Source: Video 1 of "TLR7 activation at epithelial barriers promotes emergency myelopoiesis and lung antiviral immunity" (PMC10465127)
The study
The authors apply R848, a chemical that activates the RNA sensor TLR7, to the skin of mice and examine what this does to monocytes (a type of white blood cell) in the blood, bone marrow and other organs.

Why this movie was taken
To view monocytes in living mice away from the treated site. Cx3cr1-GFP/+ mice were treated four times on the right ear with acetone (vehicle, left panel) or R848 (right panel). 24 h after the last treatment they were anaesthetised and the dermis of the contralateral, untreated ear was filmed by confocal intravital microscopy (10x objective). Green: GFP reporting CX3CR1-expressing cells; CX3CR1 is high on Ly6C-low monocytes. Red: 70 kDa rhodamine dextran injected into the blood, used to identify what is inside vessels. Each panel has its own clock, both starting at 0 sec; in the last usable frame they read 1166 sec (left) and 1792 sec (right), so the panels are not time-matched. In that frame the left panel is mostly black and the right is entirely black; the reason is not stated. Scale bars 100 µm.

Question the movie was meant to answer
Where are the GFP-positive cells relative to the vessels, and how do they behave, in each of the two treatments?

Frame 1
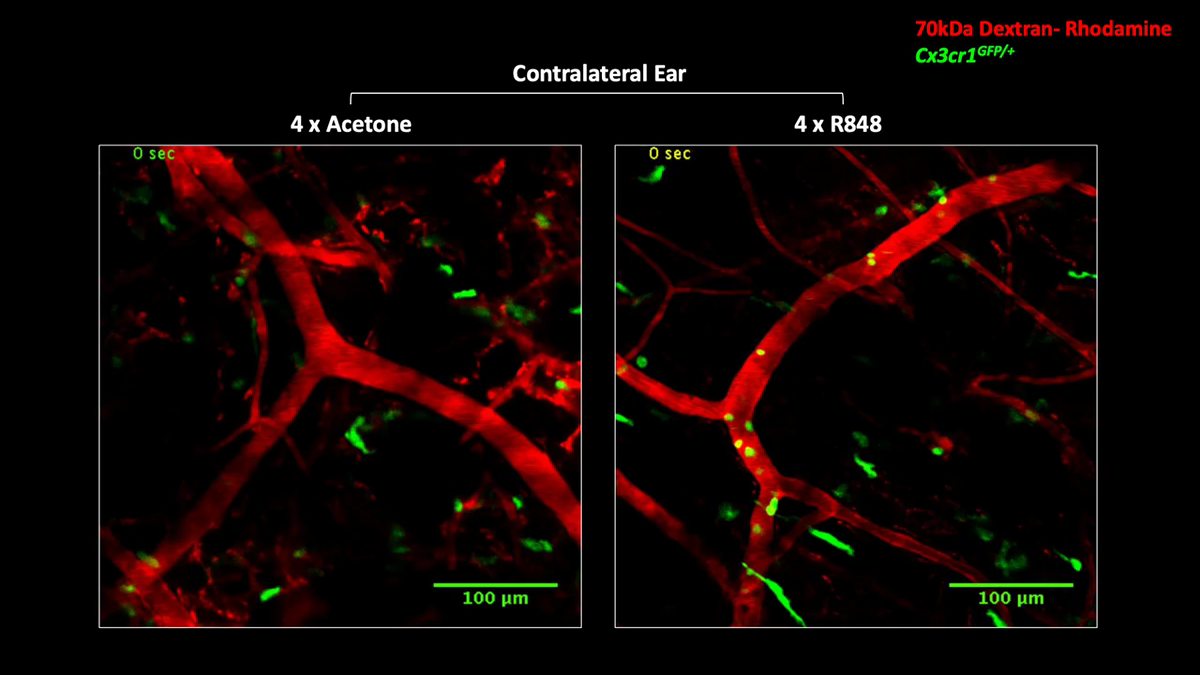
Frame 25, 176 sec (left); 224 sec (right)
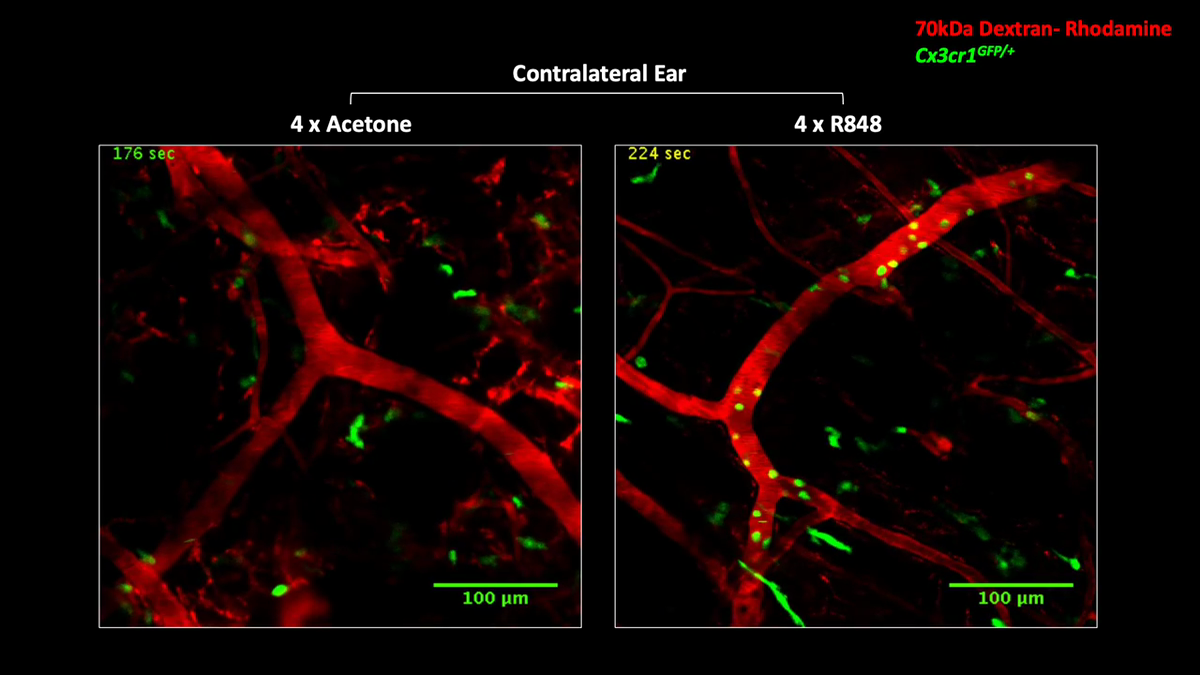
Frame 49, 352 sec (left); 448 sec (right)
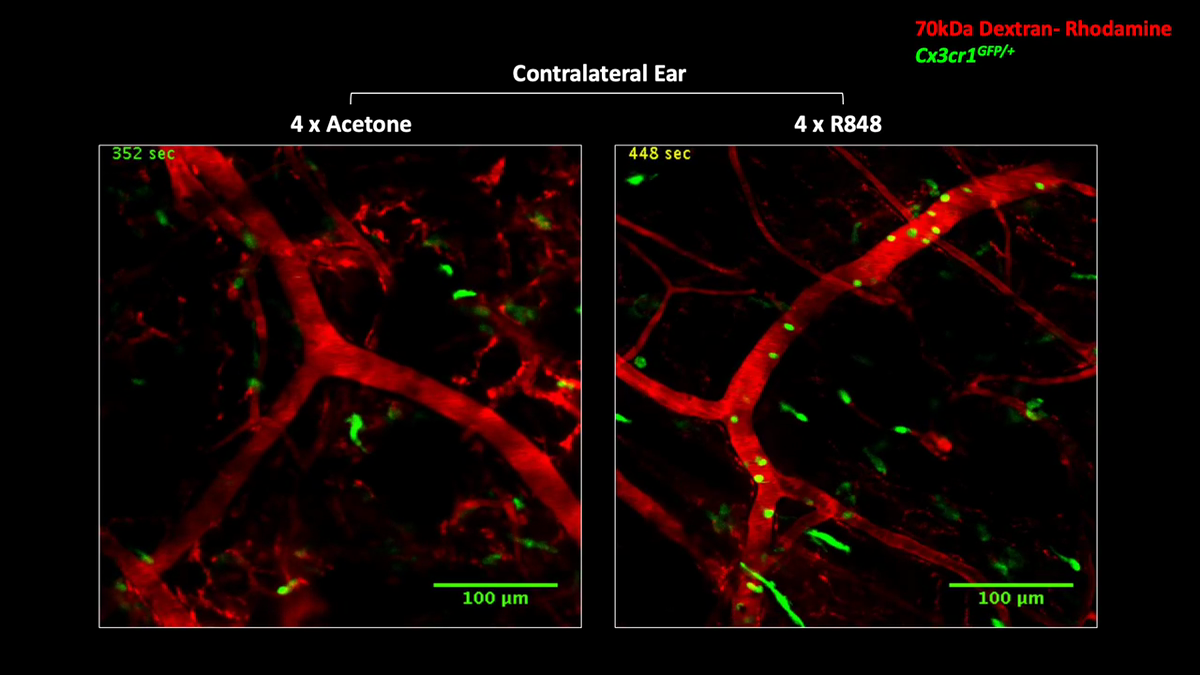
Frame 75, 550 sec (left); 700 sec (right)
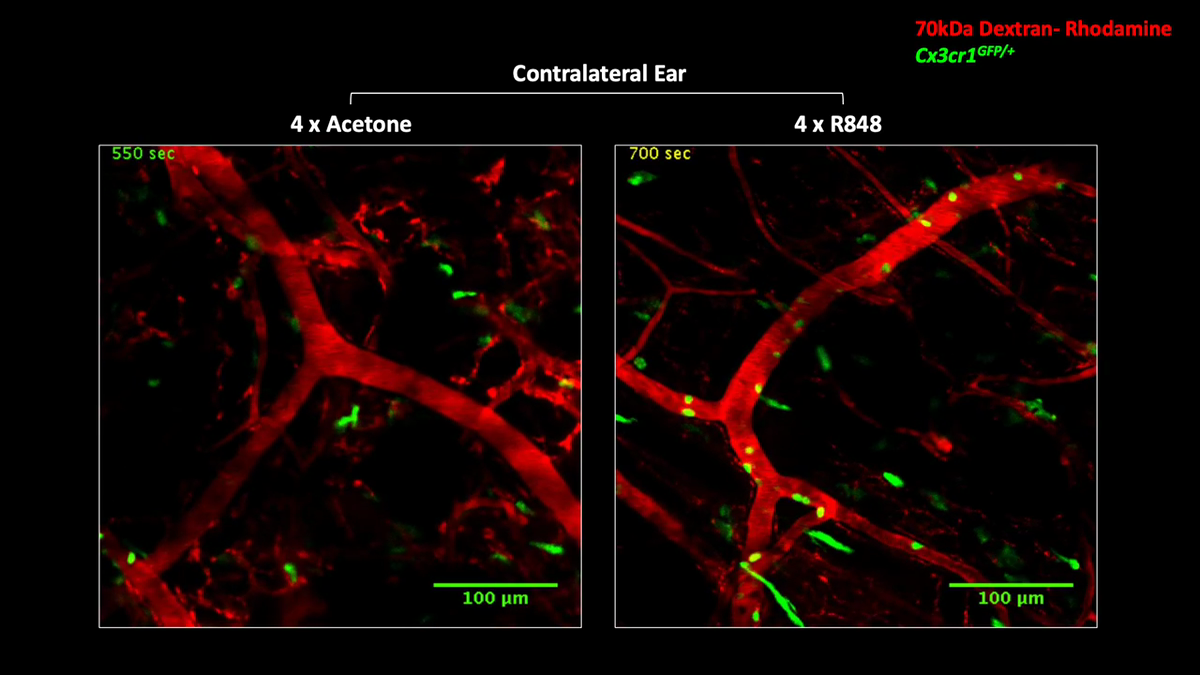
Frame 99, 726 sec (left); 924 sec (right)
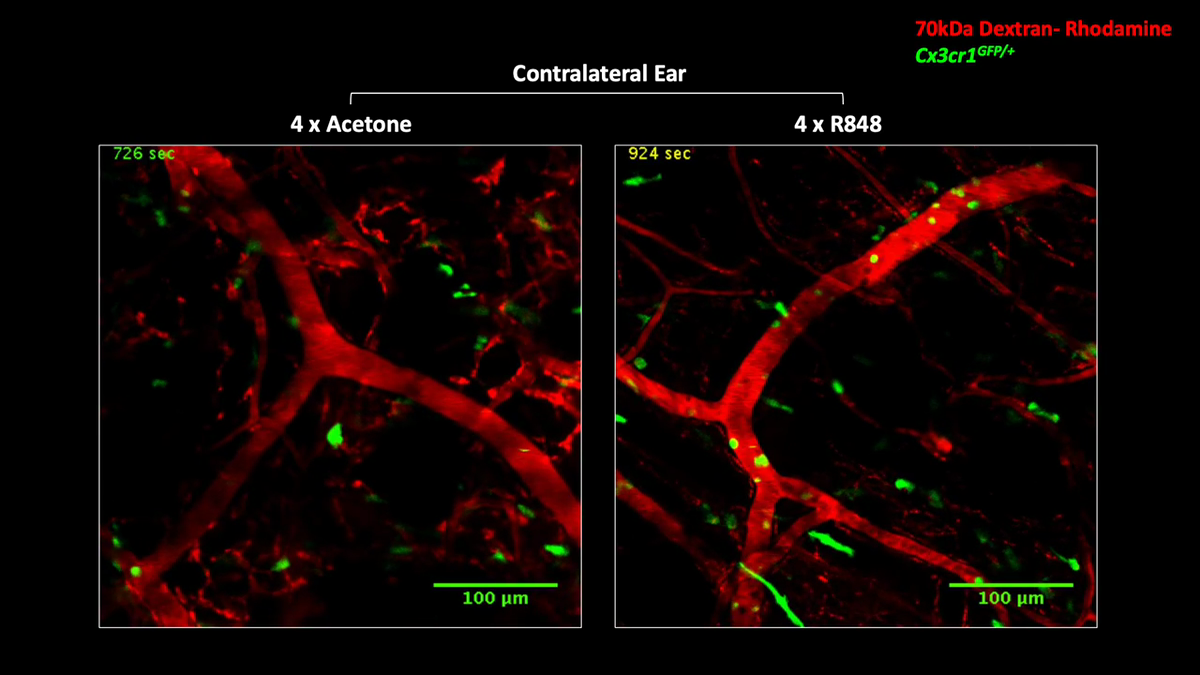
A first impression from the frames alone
A neighbouring vessel in the same R848 mouse carries almost no rounded GFP-positive cells. Seen: the main vessel often holds about twenty rounded cells, while the parallel dextran-filled vessel nearby stays almost free of them for half an hour, with only occasional thin dashes (about 336 and 1708 sec). Established: leukocytes roll and adhere mainly in venules, and arterioles carry them past quickly. Inference: the rounded-cell phenotype may be specific to vessel type or flow rate. If the acetone field shows mainly faster vessels, vessel choice could explain part of the difference between treatments. Greater depth, which lowers GFP, is an alternative, although a sharp GFP-positive cell is visible at this vessel.

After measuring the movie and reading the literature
Rounded monocytes spare a neighbouring vessel
In one R848-treated mouse, rounded GFP-positive white cells fill one skin vessel and its branches for half an hour but are almost absent from one vessel beside it; a difference in vessel type is the likely reason but was not tested.

What could not be tested comes first: no vessel in this film can be named artery or vein. Flow direction, blood speed and wall markers are unavailable, and my substitutes, red-texture striping and branching geometry, gave no answer. The result is one empty vessel in one R848 mouse.

The absence itself is solid. In 64 unique frames the lower-left vessel shows 0 rounded GFP bodies at the standard threshold and 1 at the most sensitive, while the main vessel and its branches carry 4.0 to 10.3 per 10,000 um2 per frame. I placed 370 overlapping windows of the same area on that cell-bearing tree: the emptiest held 25 detections, and 18 after dimming everything to 12%. The first reader's 'about twenty' is high; the tree averages 12.8 (range 4-22).

Depth was the main worry. In the first 32 frames the upper half of the empty vessel is as bright in dextran as the right branch (86.5 versus 86), yet yields no detection. The lower half is much dimmer, and strongly blurred faint cells would be missed there. Depth is thus an unlikely, but not excluded, cause.

The likeliest explanation is a vessel-type difference: an arteriole beside a venule. Published work in mouse ear skin finds rolling in venules and not in other microvessels. Three things count against certainty. A GFP cell stays at this vessel's left edge in 32 of 32 late frames, inside or beside it. Passing streaks are scarce (one dash, plus a streak at the edge), so fast traffic is not demonstrated. And patrolling monocytes do use arterioles and arteries.

The acetone Y vessel is similarly empty: 1 rounded body in 49 frames, with 11 thin dashes. A corner vessel in that mouse does carry cells, but its 78 detections come from 9 tracks, 4 of them long, so it is a poor matched control. The Y may join that vessel and be venous, in which case its emptiness is a real treatment effect.

The paper reports about 10-fold more cells and apparent rolling, illustrated with this image pair and plotted for 3 versus 5 mice. It does not discuss the empty vessel or state vessel matching; blinding was not done. Rising blood Ly6C-low counts independently support a treatment effect. What remains is an ordinary-looking segmental restriction and a caution about vessel choice; testing it needs vessel class and flow in all eight mice.

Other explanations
1. Depth or optical loss: about 15%. FOR: LL's lower half is dim and LL fades late; GFP could be lost more steeply than dextran, and strongly blurred faint cells are missed. AGAINST: 0 detections in 32 frames in the upper half when its red equals the right branch's; lowest window total still 18 at 12% intensity.
2. Low leukocyte supply or different flow in a vessel of the same class: about 20%. FOR: density varies 2.5-fold inside the tree (4.0 to 10.3), and even dashes are scarce in LL. AGAINST: 1 detection is far below the lowest window, 25. Not excluded, because flow is unmeasured.
3. Chance or one unlucky interval: under 5%. 0 of 370 windows came near; windows overlap and come from one tree, so this is not a formal p-value.
4. Acetone emptiness as a pure treatment effect: open. FOR: the paper's blood monocytosis and its 3 v 5 mice; the Y may join the corner vessel and so be venous. AGAINST as sole cause: an untreated-type vessel (LL) inside the R848 mouse is just as empty.

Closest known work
Nearest: PMC5438556 (opened, passages). Mouse ear skin and cremaster: leukocytes roll in all DARC+ venules and no DARC- microvessel, with a non-adherent cell caught passing an arteriole. Same: tissue and segmental restriction. Differs: labelled leukocytes and a venule marker; no R848, no CX3CR1-GFP. Left as new: only the example of this split between neighbouring vessels after distant R848, in one mouse, with vessel class inferred.
PMC3898614 (opened, passages): CX3CR1-high monocytes crawl in dermal and kidney capillaries; R848 painted on kidney prolongs retention. Local, crawling, no neighbouring-vessel comparison in the passages read.
PMC5742122 (review, opened, passages): patrolling in venules, arterioles, capillaries and arteries; R848 increases it on arterial and venular endothelium. Counts against an absolute venule rule.
PMC8485030 (review, opened): patrolling speed by vessel type.

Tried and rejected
Red-channel striping as a flow measure: 1.43 LL, 1.13 main, 1.86 right branch, 1.86 acetone Y; does not separate vessels. Branching geometry: LL/main and Y/corner crossings unresolved. Corner vessel width by profile failed (0.7 um, not used). Low-threshold acetone Y bodies (20-30 at thresholds 16-8) are mostly repeats at fixed positions such as (286,122), probably wall-side or perivascular. Acetone corner density (5.4 per 10,000 um2) as a matched venule: weakened, because 78 detections come from 9 linked tracks, only 4 of them 11 frames or longer, so a few lingering cells make the density. Rolling speed not measurable at 28 s: 24% of main-vessel detections have a neighbour within 6 px next frame, 12% at lag 15, versus 79% at the acetone corner; so 'rolling' itself is the authors' reading. My earlier whole-tree mean of about 14 is corrected to 12.8.

